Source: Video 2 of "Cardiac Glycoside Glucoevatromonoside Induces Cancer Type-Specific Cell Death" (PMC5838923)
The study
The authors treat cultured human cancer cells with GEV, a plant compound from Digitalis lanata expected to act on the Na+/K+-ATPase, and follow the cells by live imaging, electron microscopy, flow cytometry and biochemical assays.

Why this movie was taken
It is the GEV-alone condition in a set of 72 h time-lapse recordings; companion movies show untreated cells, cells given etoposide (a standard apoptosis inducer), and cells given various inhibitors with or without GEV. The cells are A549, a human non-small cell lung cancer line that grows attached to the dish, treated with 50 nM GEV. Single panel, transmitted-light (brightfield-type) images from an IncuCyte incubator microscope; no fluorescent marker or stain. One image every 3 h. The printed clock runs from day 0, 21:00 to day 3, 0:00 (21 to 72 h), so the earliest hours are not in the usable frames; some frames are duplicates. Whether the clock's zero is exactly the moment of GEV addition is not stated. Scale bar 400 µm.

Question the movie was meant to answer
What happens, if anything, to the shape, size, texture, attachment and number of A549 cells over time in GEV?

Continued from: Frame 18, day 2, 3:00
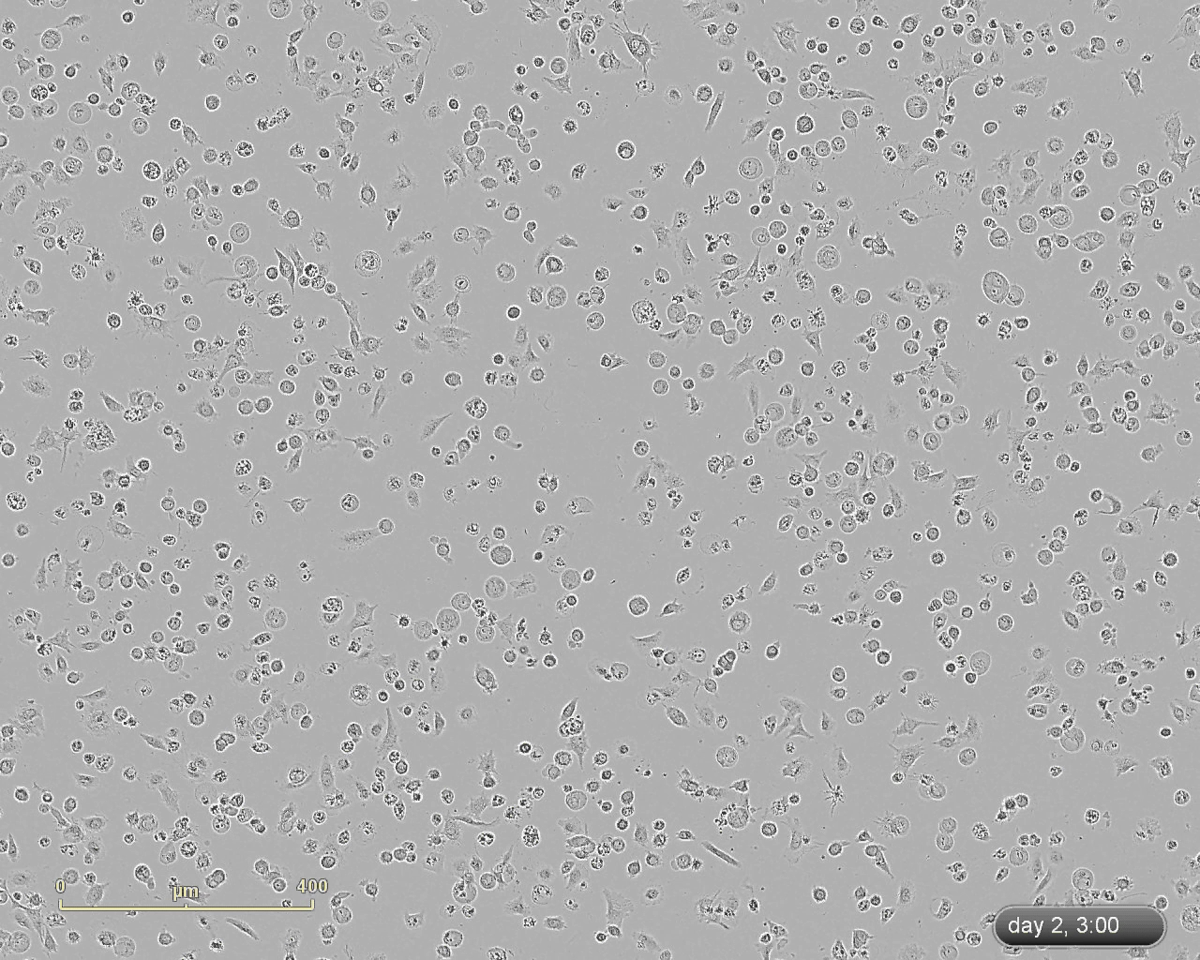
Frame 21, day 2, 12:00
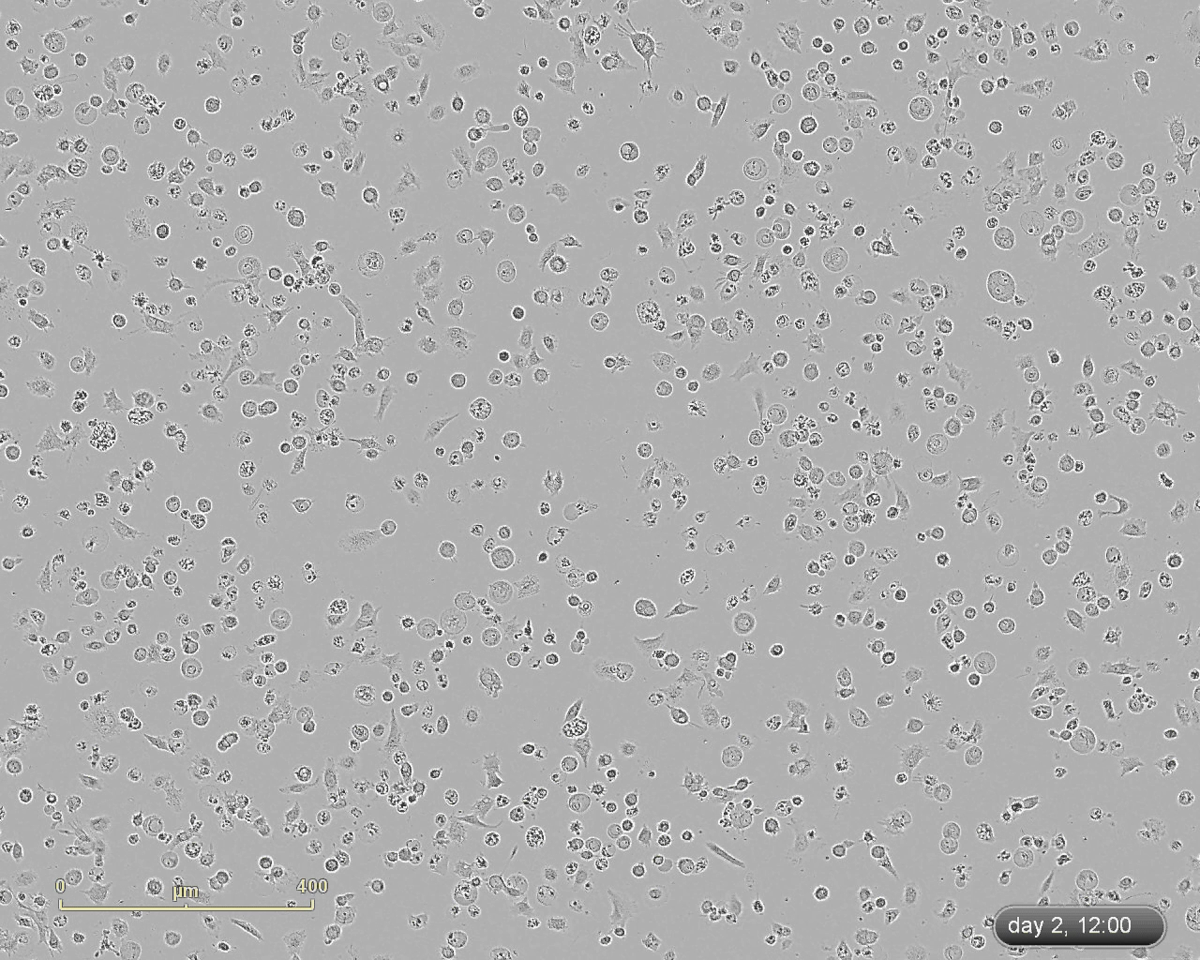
A549 cells are still collapsing 60 h into the recording, at very different speeds, and swollen cells are now bursting too. Two neighbouring spindle cells lose their extended shapes between 3:00 and 6:00 and appear to join a knobbly clump beside already rounded cells, probably because contraction pulled them in as adhesions failed. A nearby oval cell withdraws its remaining process more gradually and is compact by 12:00, without obvious fragmentation. A large, ragged blebbed mass gathers into a rounder body by 6:00, then stays packed with distinct globules through 12:00, perhaps held by a shared membrane or residual adhesion.

In the crowded region, one rounded cell becomes a clear envelope with a single small dense dot by 9:00, and the round cell touching the large oval collapses between 9:00 and 12:00 to a dark scrap beside a faint outline, as expected if membrane fails abruptly. The large oval itself keeps both nuclei. The second two-nucleated cell, oval at 3:00, flattens again with spiky edges by 9:00, so its shape loss is partly reversible. Some polygonal and spindle cells remain anchored. Bare dish stays open, and most remnants remain in place.

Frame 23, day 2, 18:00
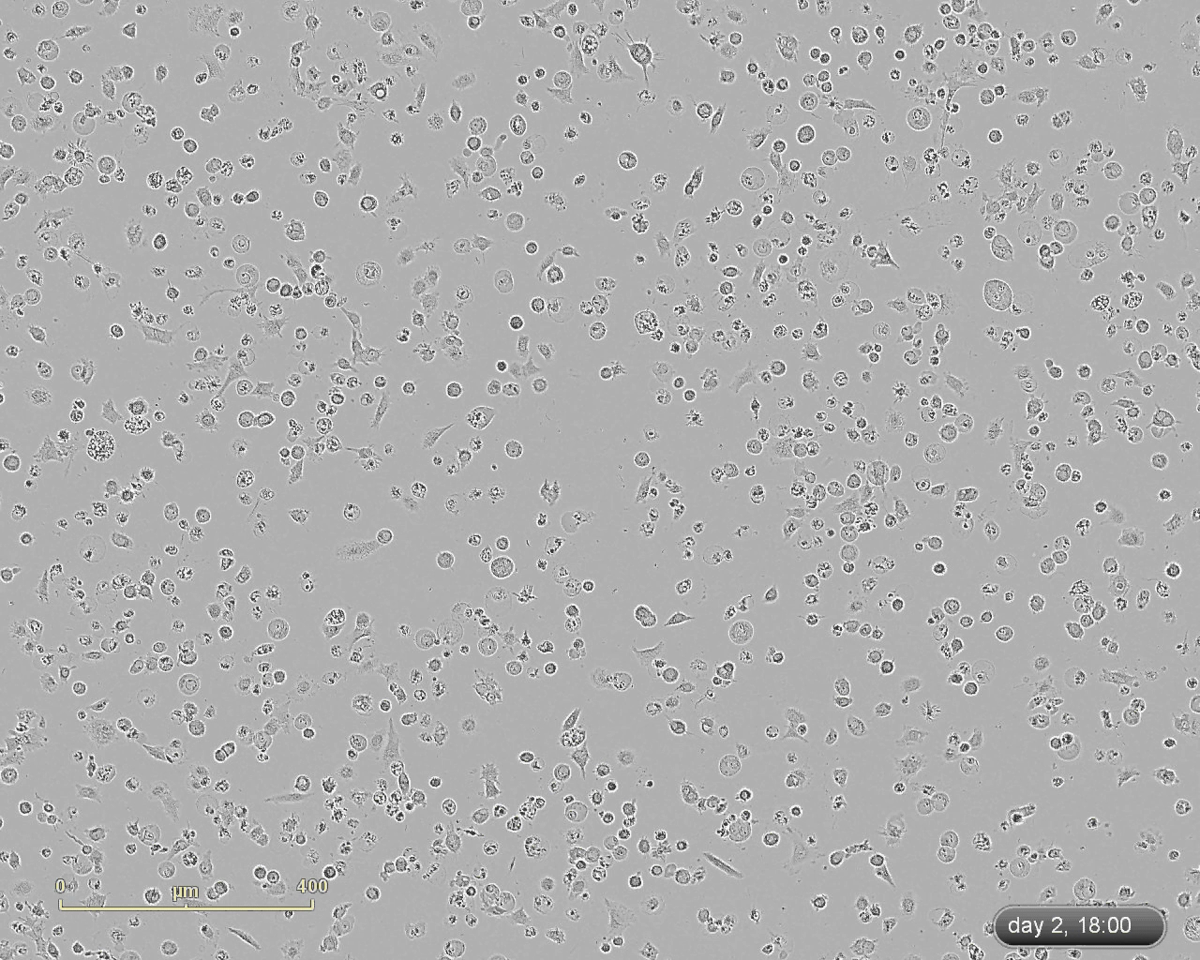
A549 cells are now losing membrane integrity in larger numbers. In the crowded region, the two-nucleated cell that had rounded at 3:00 and then flattened again with spiky edges becomes a faint, widened envelope holding two small condensed nuclei by 15:00, and stays that way at 18:00. A curled cell still has sharp edges at 15:00, then turns into a pale, flattened ghost by 18:00 without passing through a ball, probably because its contents leaked out.

Between 15:00 and 18:00 several swollen discs also give way, each leaving a thin envelope around granular or condensed remains. One of them had held a steady width of about 38 µm since day 1, 18:00, so it burst without further visible swelling; in ouabain-treated kidney cells too, swelling alone did not explain rupture (PMC7498651). Ion overload after pump blockade could still contribute, as could any late membrane failure. Meanwhile, a tapering spindle cell contracts into a small knobbly body by 15:00, so the contractile route continues. The large oval keeps a smooth outline, but its two nuclei are losing their clear borders and their nucleoli have become dark clumps. Some spread cells remain anchored. Bare dish stays open.

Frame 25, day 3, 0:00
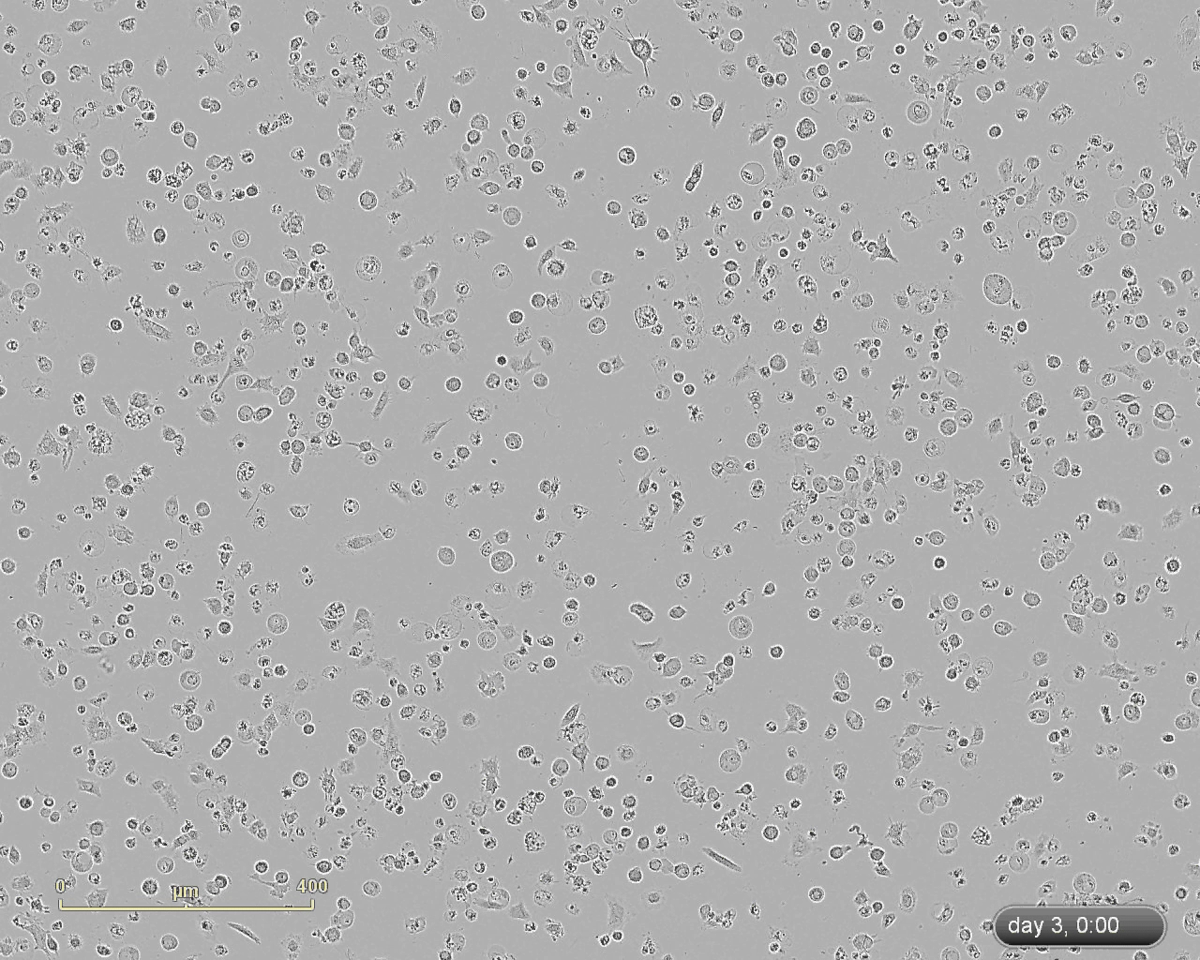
By 72 h on the clock, GEV-exposed A549 cells have mostly become rounded bodies, blebbed clusters or faint ghosts, and some late holdouts are still giving way. A tapering cell in the open area contracts into a compact body by 21:00, while another near the lower edge withdraws its processes by 0:00; contraction therefore still works in some cells. In the crowded region, a swollen disc intact at 21:00 is a faint envelope around a small, dense remnant by 0:00, probably because cytoplasm has leaked out through failed membrane. The large globule-packed mass loosens and loses its sharp outline, so its earlier packing was not a stable end state.

An oval cell beside the large tail-less oval collapses by 21:00 into a faint patch with dark clumps, so it lysed in place rather than detaching. An older ghost does leave the dish by 21:00, so some remnants are cleared. The large oval keeps its smooth outline, but its two nuclei are reduced to irregular dark clumps, which suggests it is dying or dead behind an unbroken surface. A few flat cells remain anchored, and bare dish stays open, with no visible regrowth. This fits lasting loss of adhesion and ion control, but shape alone cannot establish pump blockade or one death pathway.

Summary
A549 cells stay spread through integrin adhesions, actomyosin tension and ion gradients maintained by the Na+/K+-ATPase, the expected target of GEV. Nearly all cells were flat at clock zero; by 21 h spread cells with clear nucleoli lay beside granular round cells and blebbed clusters. Compact bodies rose from about 80 to 380 in those 21 h and levelled near 580 by the evening of day 1, so most rounding was over before the second half of the recording. Some cells contracted into knobbly clusters within 3 h, others withdrew their processes gradually, and a few flattened again after rounding. From day 1, 15:00, some cells swelled and paled. From day 2, 0:00, swollen cells burst into ghosts, most visibly between day 2, 6:00 and 18:00, leaving condensed remnants in thin envelopes. Bare dish never filled in, and most remnants stayed in place. Blocked pumping could explain lost adhesion and volume control, but ions, ATP and pump activity were not measured.

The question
The movie answers this largely. In GEV, A549 cells lose their spread shape, becoming compact, blebbed or swollen, and their texture turns from flat with visible nucleoli to coarse, granular or ghost-like. The covered area falls from about 60% to 52% at 21 h and 46% at 72 h, while untreated cells go from about 61% to 72% and then 80%, and stay mostly spread, with round bodies becoming common only late, in a crowded layer. Etoposide-treated cells also die in part, but many remain flat, so wholesale rounding is not simply what dying A549 cells do. GEV with the caspase inhibitor zVAD rounds as many cells, so rounding does not seem to need caspases. Spreading is lost far more than cell bodies are, and lingering remnants hide viable number. These are single fields, and the death pathway remains open.

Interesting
A large cell with two nuclei rounds by day 1, 12:00, keeps both nuclei distinct until day 2, 15:00, and then shows only dark nuclear clumps inside an unbroken outline. It was two-nucleated by clock 3:00, so failed division or fusion came earlier. A second two-nucleated cell also rounded gently but burst by day 2, 15:00, so two nuclei do not guarantee slow lysis. DNA, membrane and viability dyes would show when each cell died.

A few slender cells keep nearly the same place and outline from day 1, 12:00 to the end. They could be alive and arrested, or dead without rounding. Confidence is moderate; calcein with a membrane-impermeant DNA dye, followed by drug washout, would separate these.

Contracting and swelling cells coexist in one dish. Swelling with detachment is known for cardiac glycosides in other non-rodent cells (PMC7498651), and in A549 digoxin and ouabain raised Na+ and ATP within hours (PMC8133365), so early ATP shortage is an unlikely cause. One swollen cell held its size for about 21 h before rupture, so something beyond swelling probably breaks the membrane. I am sure of the diversity but unsure whether these are separate pathways or successive stages. Single-cell imaging of Na+, K+, caspase activity and membrane permeability at shorter intervals could decide.

